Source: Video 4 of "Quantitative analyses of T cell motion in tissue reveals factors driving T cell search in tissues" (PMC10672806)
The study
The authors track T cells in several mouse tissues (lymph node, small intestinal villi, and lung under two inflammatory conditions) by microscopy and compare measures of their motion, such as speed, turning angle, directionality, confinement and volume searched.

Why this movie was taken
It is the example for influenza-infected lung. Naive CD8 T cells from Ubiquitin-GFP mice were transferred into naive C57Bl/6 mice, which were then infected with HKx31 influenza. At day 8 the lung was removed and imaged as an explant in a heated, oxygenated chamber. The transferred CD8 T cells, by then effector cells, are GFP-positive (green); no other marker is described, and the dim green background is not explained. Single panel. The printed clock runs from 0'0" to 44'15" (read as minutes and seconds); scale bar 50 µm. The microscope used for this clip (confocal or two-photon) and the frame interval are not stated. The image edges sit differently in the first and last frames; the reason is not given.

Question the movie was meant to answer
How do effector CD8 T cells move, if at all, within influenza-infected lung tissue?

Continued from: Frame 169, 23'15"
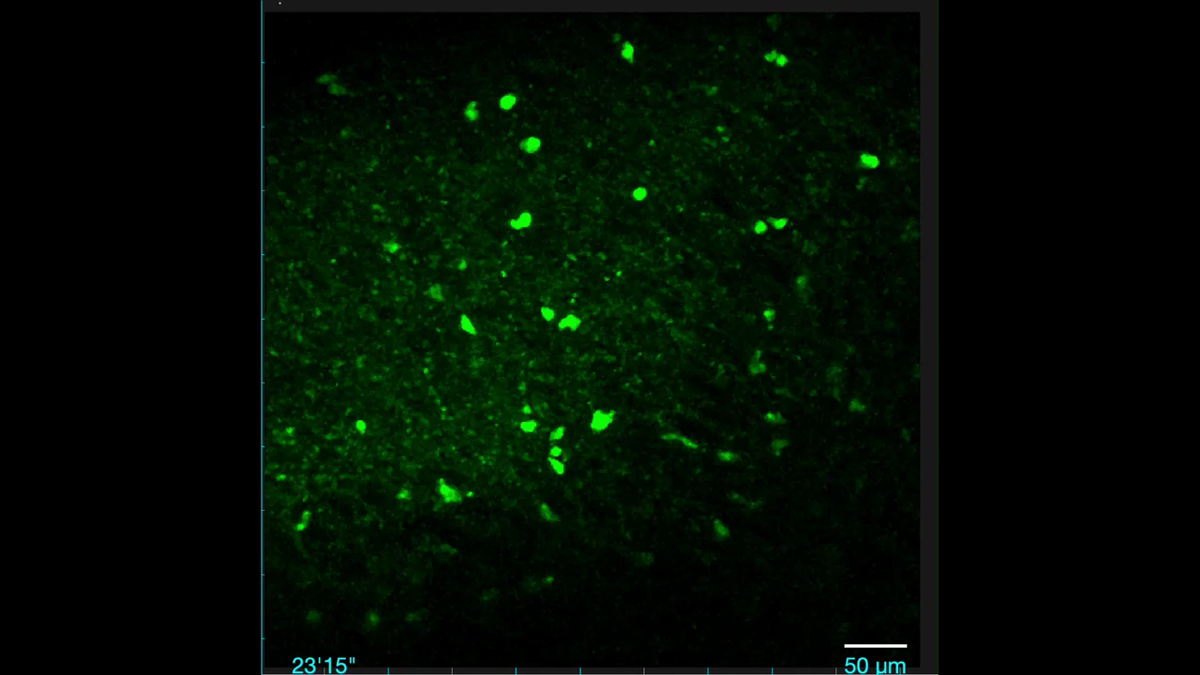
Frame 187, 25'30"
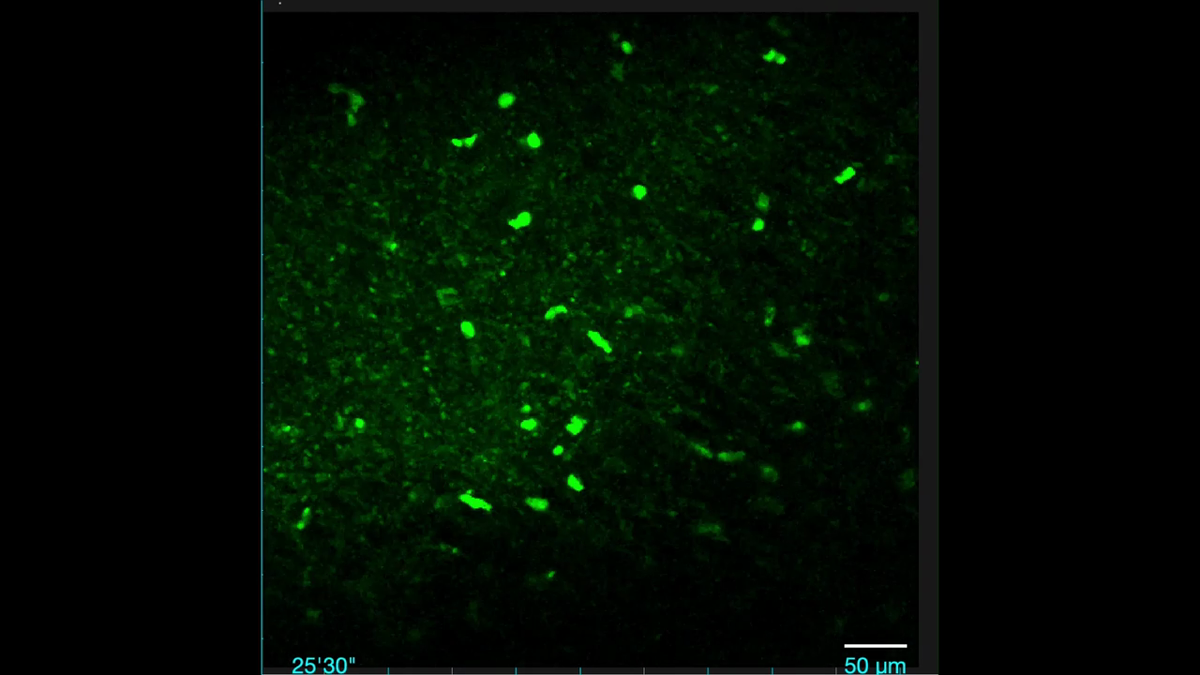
Effector T cells are sliding past and leaving neighbours that stay put, further evidence that meeting another T cell does not by itself arrest them. On the right, one cell of a touching pair flattens into a crescent, curves around its round, fixed companion and ends about 20 µm from where it began, dimmer and probably deeper. In the lower group, the larger cell of the long-lived close pair departs by about 19 µm while its small partner stays, so whatever holds the small cell, perhaps antigen or adhesion, no longer holds both.

Release is also staggered. An upper-left cell lingers until 24'0", then extends with a faint trailing tail, turns and ends as a bent body about 25 µm away, while two rounded neighbours do not move. Of the two cells that recently converged, one stretches into a rod and travels about 28 µm as the other reshapes almost in place.

A large bright cell creeps about 20 µm toward a thin neighbour, which shifts past it and is lost by 25'30", probably by leaving the imaged depth.

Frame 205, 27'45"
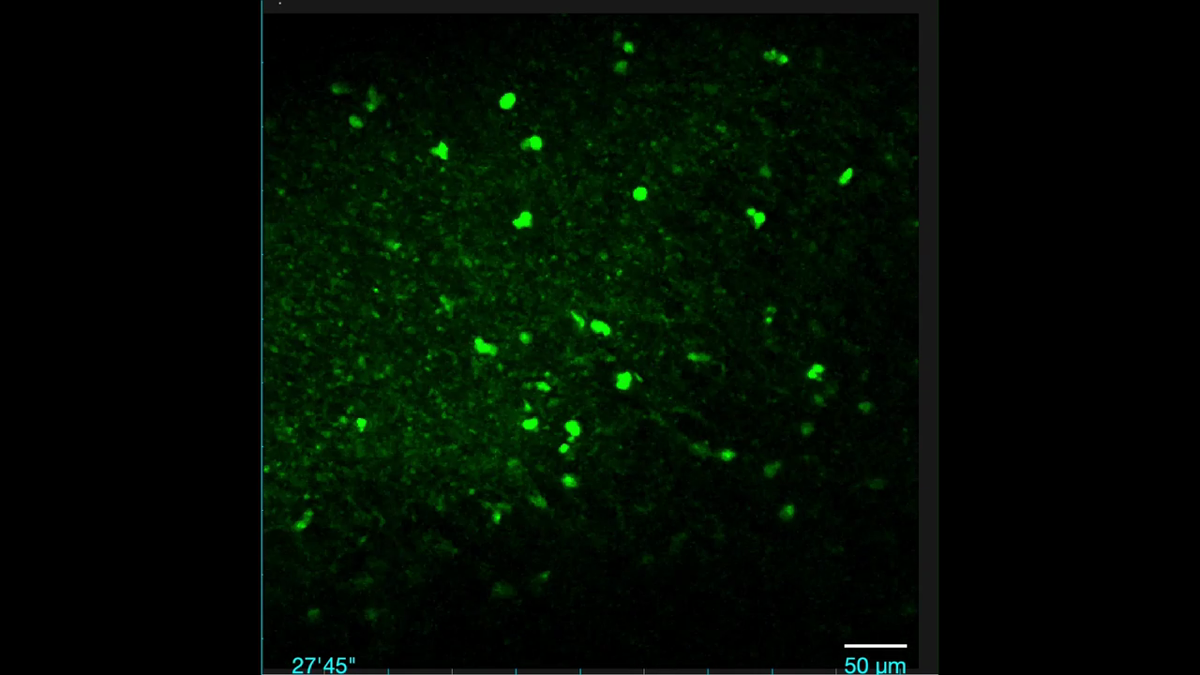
The effector T cells are showing a full run-to-stop sequence: the rod-shaped cell in the middle of the lung field shortens to a teardrop as it advances about 18 µm, then lobes as it covers about 15 µm more. It then gains only about 4 µm in the last 45 seconds and becomes compact. Braking over about a minute suggests lost polarity, probably from antigen, adhesion or a tight space.

The bent cell it left is no longer reshaping in place. It narrows and crawls about 18 µm, as another approaches from the opposite side by about 28 µm, slowing the gap to near contact. Their opposing headings again argue against bulk flow; a shared cue or chance crossing remains possible.

To their left, another cell dims, lobes and brightens about 20 µm away, perhaps crossing depths. Rounded upper cells still hold. The small cell left behind by the former close pair stays in place and gains a new contact: the broad bright cell that crept over by 25'30" extends onto it. Its departed partner stays 25–30 µm away on the other side, so a held cell can be visited by different neighbours.

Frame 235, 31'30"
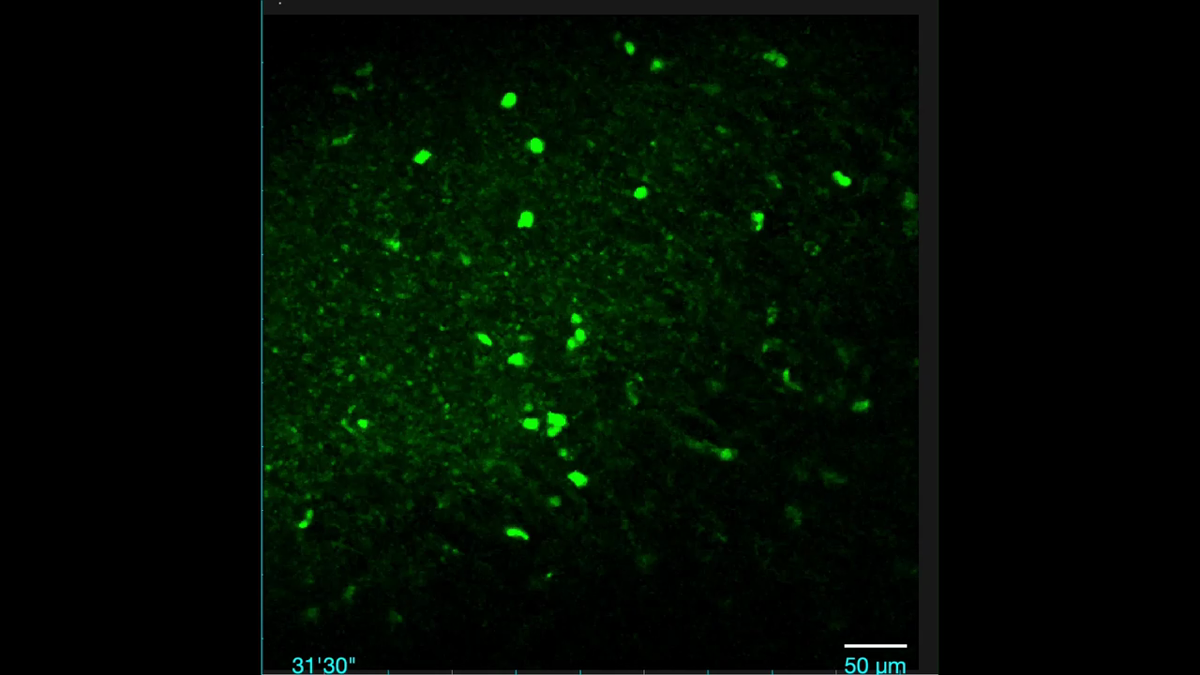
The effector T cells are now forming longer-lasting neighbourly contacts as well as passing ones. The two cells that converged in the middle of the lung meet by 28'30" and stay touching or closely adjacent through 31'30"; the larger reshapes and shifts about 20 µm, while the thin one becomes compact. Shared antigen, adhesion or confinement could slow both, so my "within a minute or two" limit was too short for some encounters.

In the lower group, the small held cell's former partner reaches up toward it at 28'30" and draws back. The broad cell on its other side stays put until about 29'15", extends away from it, then draws its body next to another anchored cell, so held cells can switch neighbours. Near the upper tissue edge, a cell lingers, runs about 25 µm in 90 seconds (roughly 17 µm/min), and stops, while rounded cells nearby hold.

The cell that had braked becomes lobed by 30'45", then a faint, curved, broken outline. Departure from the imaged depth is possible, but with bright neighbours persisting, death cannot be excluded.

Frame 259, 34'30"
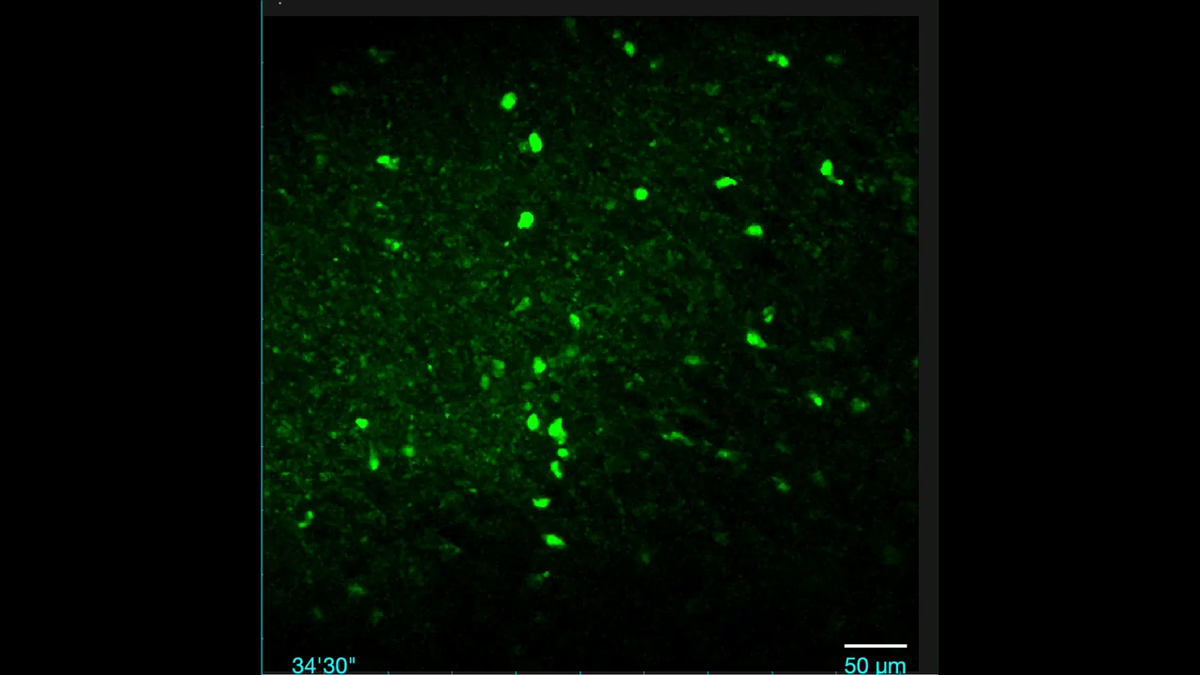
The effector T cells keep releasing one at a time while close neighbours stay held, so arrest seems to be set cell by cell. The upper-left cell that broke loose after 24'0" had crept on slowly since then; it now stretches and travels about 28 µm, mostly before 33'0", then slows. Four round cells in the upper tissue do not move, although one elongates in place. On the right, a thin cell runs about 42 µm (roughly 14 µm/min) and shortens; another, near the right edge, shifts about 14 µm and trails a thin tail, probably its rear uropod.

In the lower group, the departed partner crawls back about 19 µm, touches the small held cell again and is still beside it at 34'30", so their separation was not final. The lowest cell creeps steadily past for about 31 µm. The pair in the middle parts by 32'15": the compact cell holds its place and stays bright, while the larger one moves off, stretches into a rod by 33'0" and then fades, probably by leaving the imaged depth.

The broken outline was followed at 32'15" by a faint elongated body about 20 µm away; if it is the same cell, death is less likely.

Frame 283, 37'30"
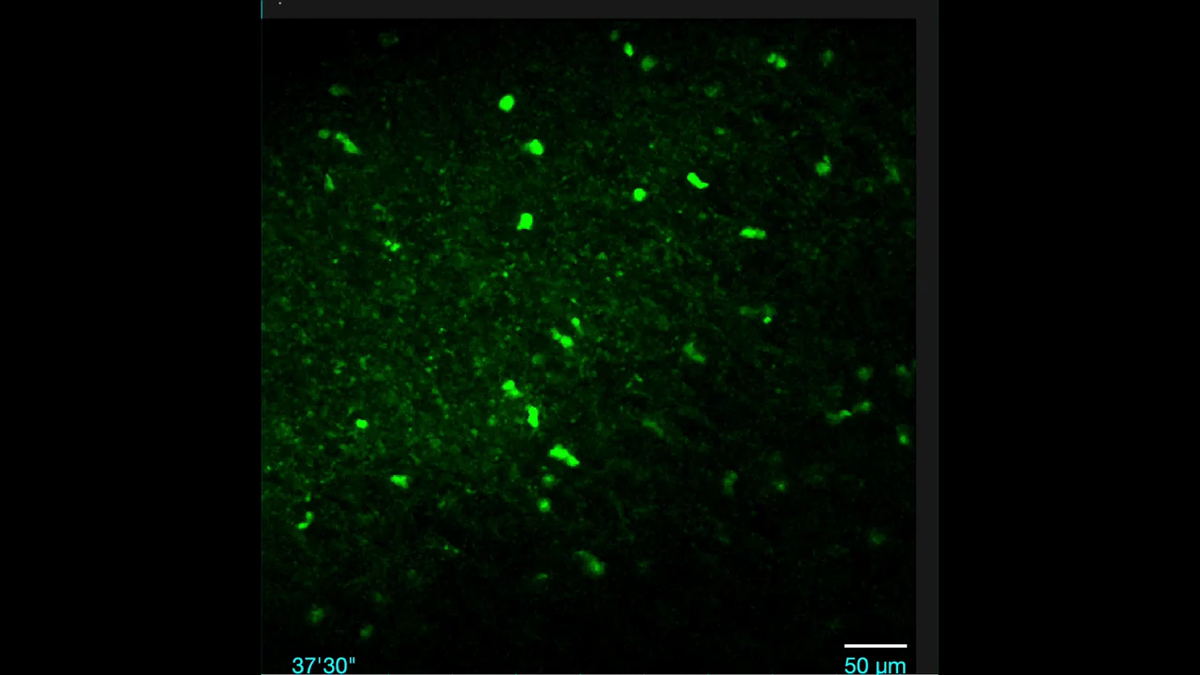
The effector T cells keep rearranging their contacts, and here one appears to touch an anchored neighbour and leave it within about two minutes. In the lower group, a cell crawls roughly 18 µm toward the anchored cell. A bent body lies alongside it at 36'45", then compacts to one side by 37'30". A dimmer cell was already at that side, so the bent body may be two overlapping cells and the departure is less certain than the approach. The anchored cell lengthens and lobes in place, so it is probably still held but not inert.

The group's largest cell bends over the small cell below it at 35'15" and becomes a three-cornered body, then a two-lobed one about 20 µm from its start. Because the small cell is no longer distinct, this profile probably contains both.

Runs persist elsewhere: the lowest cell covers about 35 µm (roughly 12 µm/min), and an upper-right cell branches partway through a 23 µm advance, perhaps testing competing fronts before one wins. The tailed cell near the right edge loses its tail with little net travel. Several round upper cells still hold, consistent with stable adhesion or antigen contact.

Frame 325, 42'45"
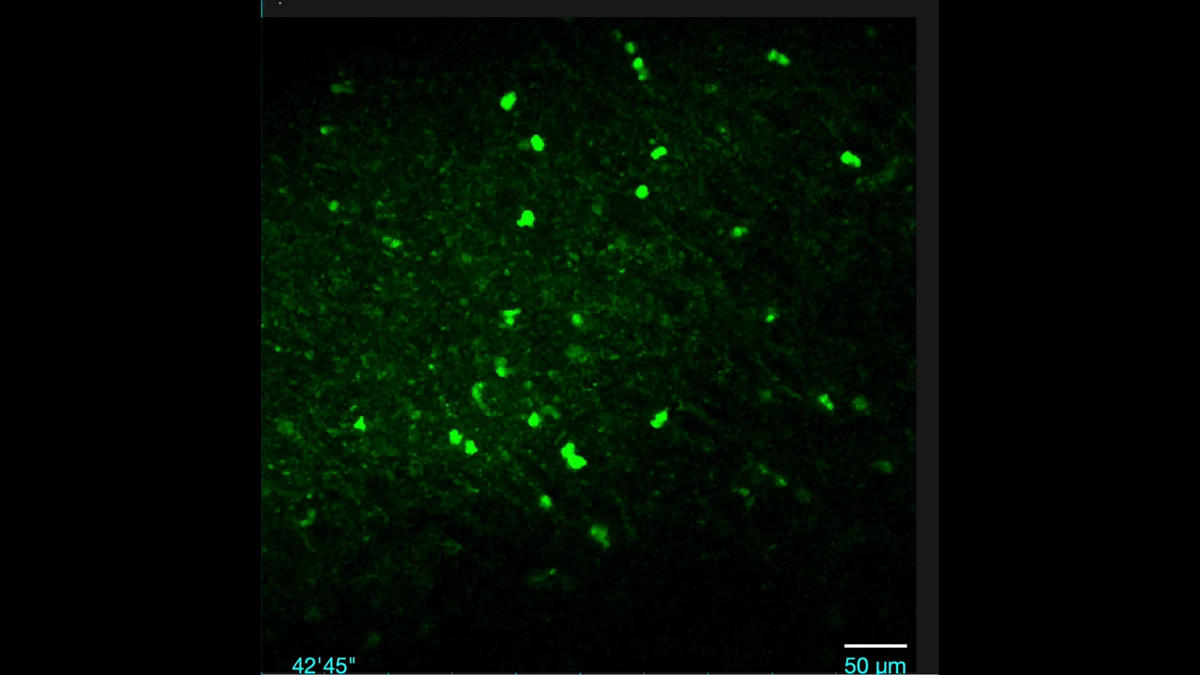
The effector T cells still pair long holds with single runs, and one run here shows a turn followed by a stop. In the upper right tissue, an elongated cell crawls up and past a fixed round neighbour, veers left while stretching into a rod, and covers about 35 µm, mostly before 41'15", ending compact. Another cell nearby stops by 39'45", mainly by drawing in its length. The round upper cells move only with tissue drift, so their arrest, probably through adhesion or antigen, has outlasted many neighbours' runs.

In the lower group, the two-lobed body separates at 39'0" into a small cell and a larger one, which touch again by 41'15". This supports my reading that both were present; the pair is repeatedly renewing contact. The anchored cell's recent visitor extends away and moves about 15 µm off by 41'15".

Two bright cells appear to the left at 42'45", where only faint spots preceded them, so a change in depth is likelier than rapid arrival.

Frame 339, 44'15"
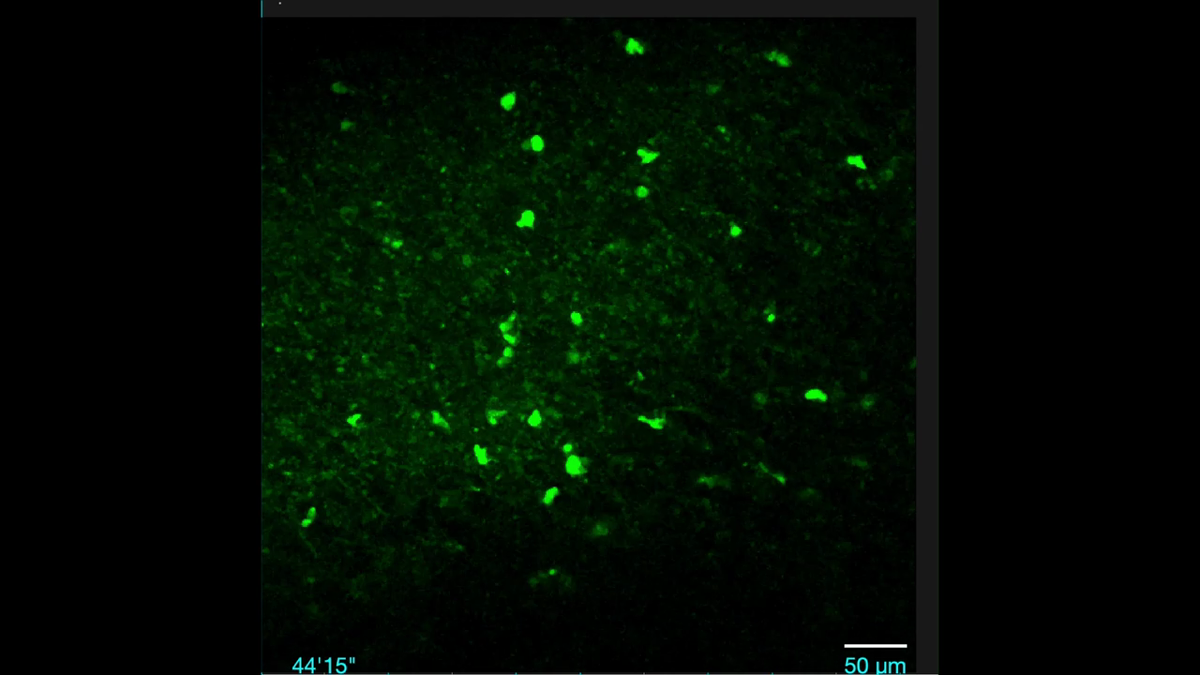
The effector T cells end the movie as they began, with held cells beside cells that run or probe. On the left of the lower group, the two bright adjacent cells part in opposite directions, the first mostly by 43'30" while its partner mainly stretches, then shifts afterwards. They go from about 14 to 40 µm apart, which shows no lasting attachment and argues against shared flow. The long-paired large and small cells also draw apart again. Two cells above them converge to near contact, so encounters are still turning over.

Near the top, a mobile cell closes on a neighbour that has kept its place since the start. At 42'45" the two are separate, the mobile one trailing a beaded rear; it draws this in as it advances about 12 µm, touches the held cell by 43'30" and shares one lobed outline with it by 44'15". This repeats the meeting seen at this spot around 18'45", and could reflect a shared target, a shared path or overlap. In the upper right tissue, the compact cell that had stopped branches and shifts about 9 µm, so its arrest was brief.

Three rounded upper cells remain fixed. Among clear cells followed for several minutes, about half ranged more than 25 µm and about a third stayed within 10–15 µm; antigen or adhesion could explain the holding, but neither is labelled.

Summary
Effector CD8 T cells in influenza-infected lung must touch infected cells to kill them, so crawling and stopping set how much tissue each cell inspects. The GFP-positive cells here did both throughout. By 3'0" some crawled while neighbours stayed put, and by 7'30" individual cells were switching between the two states. Runners stretched, then shortened as the rear caught up (15'0" to 19'30"), which fits actin-driven extension and myosin-driven retraction, though neither was imaged. Clear runs covered about 20–50 µm at roughly 10–20 µm/min, but they were the exception: the median in-plane step of clearly visible cells was about 3 µm/min, and only about one step in nine exceeded 10 µm/min. Stops could come within a minute (27'45"), and release was staggered (25'30", 34'30"). T cells often met and parted within minutes, but some stayed adjacent for about three (28'30" to 31'30"). Two rounded upper cells kept their places within a few µm from 0'0" to 44'15". The background change at 11'15" probably reflects imaging depth, because dimmed held cells reappeared in the same places by 12'0"; such shifts account for some losses and arrivals.

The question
Effector CD8 T cells in this lung do move, by intermittent crawling: short runs and turns separated by slow or paused periods, beside roughly a third of the clearly followed cells that stay held. The movie answers this partly. Clear evidence comes from the oblique run ending at 11'15", the release at 15'0", the run that brakes at 27'45", and the upper cells that stay in place at 0'0", 12'0", 19'30", 31'30" and 44'15". Neighbours heading in opposite directions argue against bulk flow. In LPS-inflamed lung, effector T cells likewise alternate between confined and fast, straight migration, with a median of 2.3 µm/min (PMC5647329); in another influenza study, day 8 lung T cells averaged about 10 µm/min (PMC3606384). My figure is only a rough comparison: it is measured in the image plane, depth changes and crossings break tracks, long tracks favour slow cells, and this is one explant. Confinement and volume searched are not established. The movie cannot show why cells stop; in influenza-infected trachea, blocking peptide–MHC reversed arrest (PMC5028057), which makes antigen a reasonable candidate here.

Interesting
1. Two upper cells barely move for 44 minutes while others run nearby; a third is held from 3'45" onward, after an earlier shift of about 18 µm. They may be bound to antigen, adherent to matrix or vessel, or unhealthy. I am confident of the arrest, not the cause. Test: label virus, vessels and dead cells, add a calcium reporter, and block MHC class I or integrins.

2. A small cell in the lower group stays nearly in place from about 18'0" while two larger cells visit it. One leaves by 25'30" and returns by 34'30"; the other, a broad cell, touches it at 27'45", overlies it from 35'15", parts at 39'0" and touches again at 41'15". They could share a target, exchange signals or simply be confined together. Moderate confidence, because overlap could swap identities. Test: multicolour T cells, fast volumetric imaging and labelled infected cells.

3. Near the top edge, another cell keeps its place all movie, and a mobile cell twice closes on it and shares its outline, around 18'45" and again by 44'15". A common target or path could bring cells to the same spot, or they could overlap at different depths. I am confident of the two approaches, less of true contact or of its being the same visitor. Test: volumetric imaging with labelled antigen and alveolar structure.

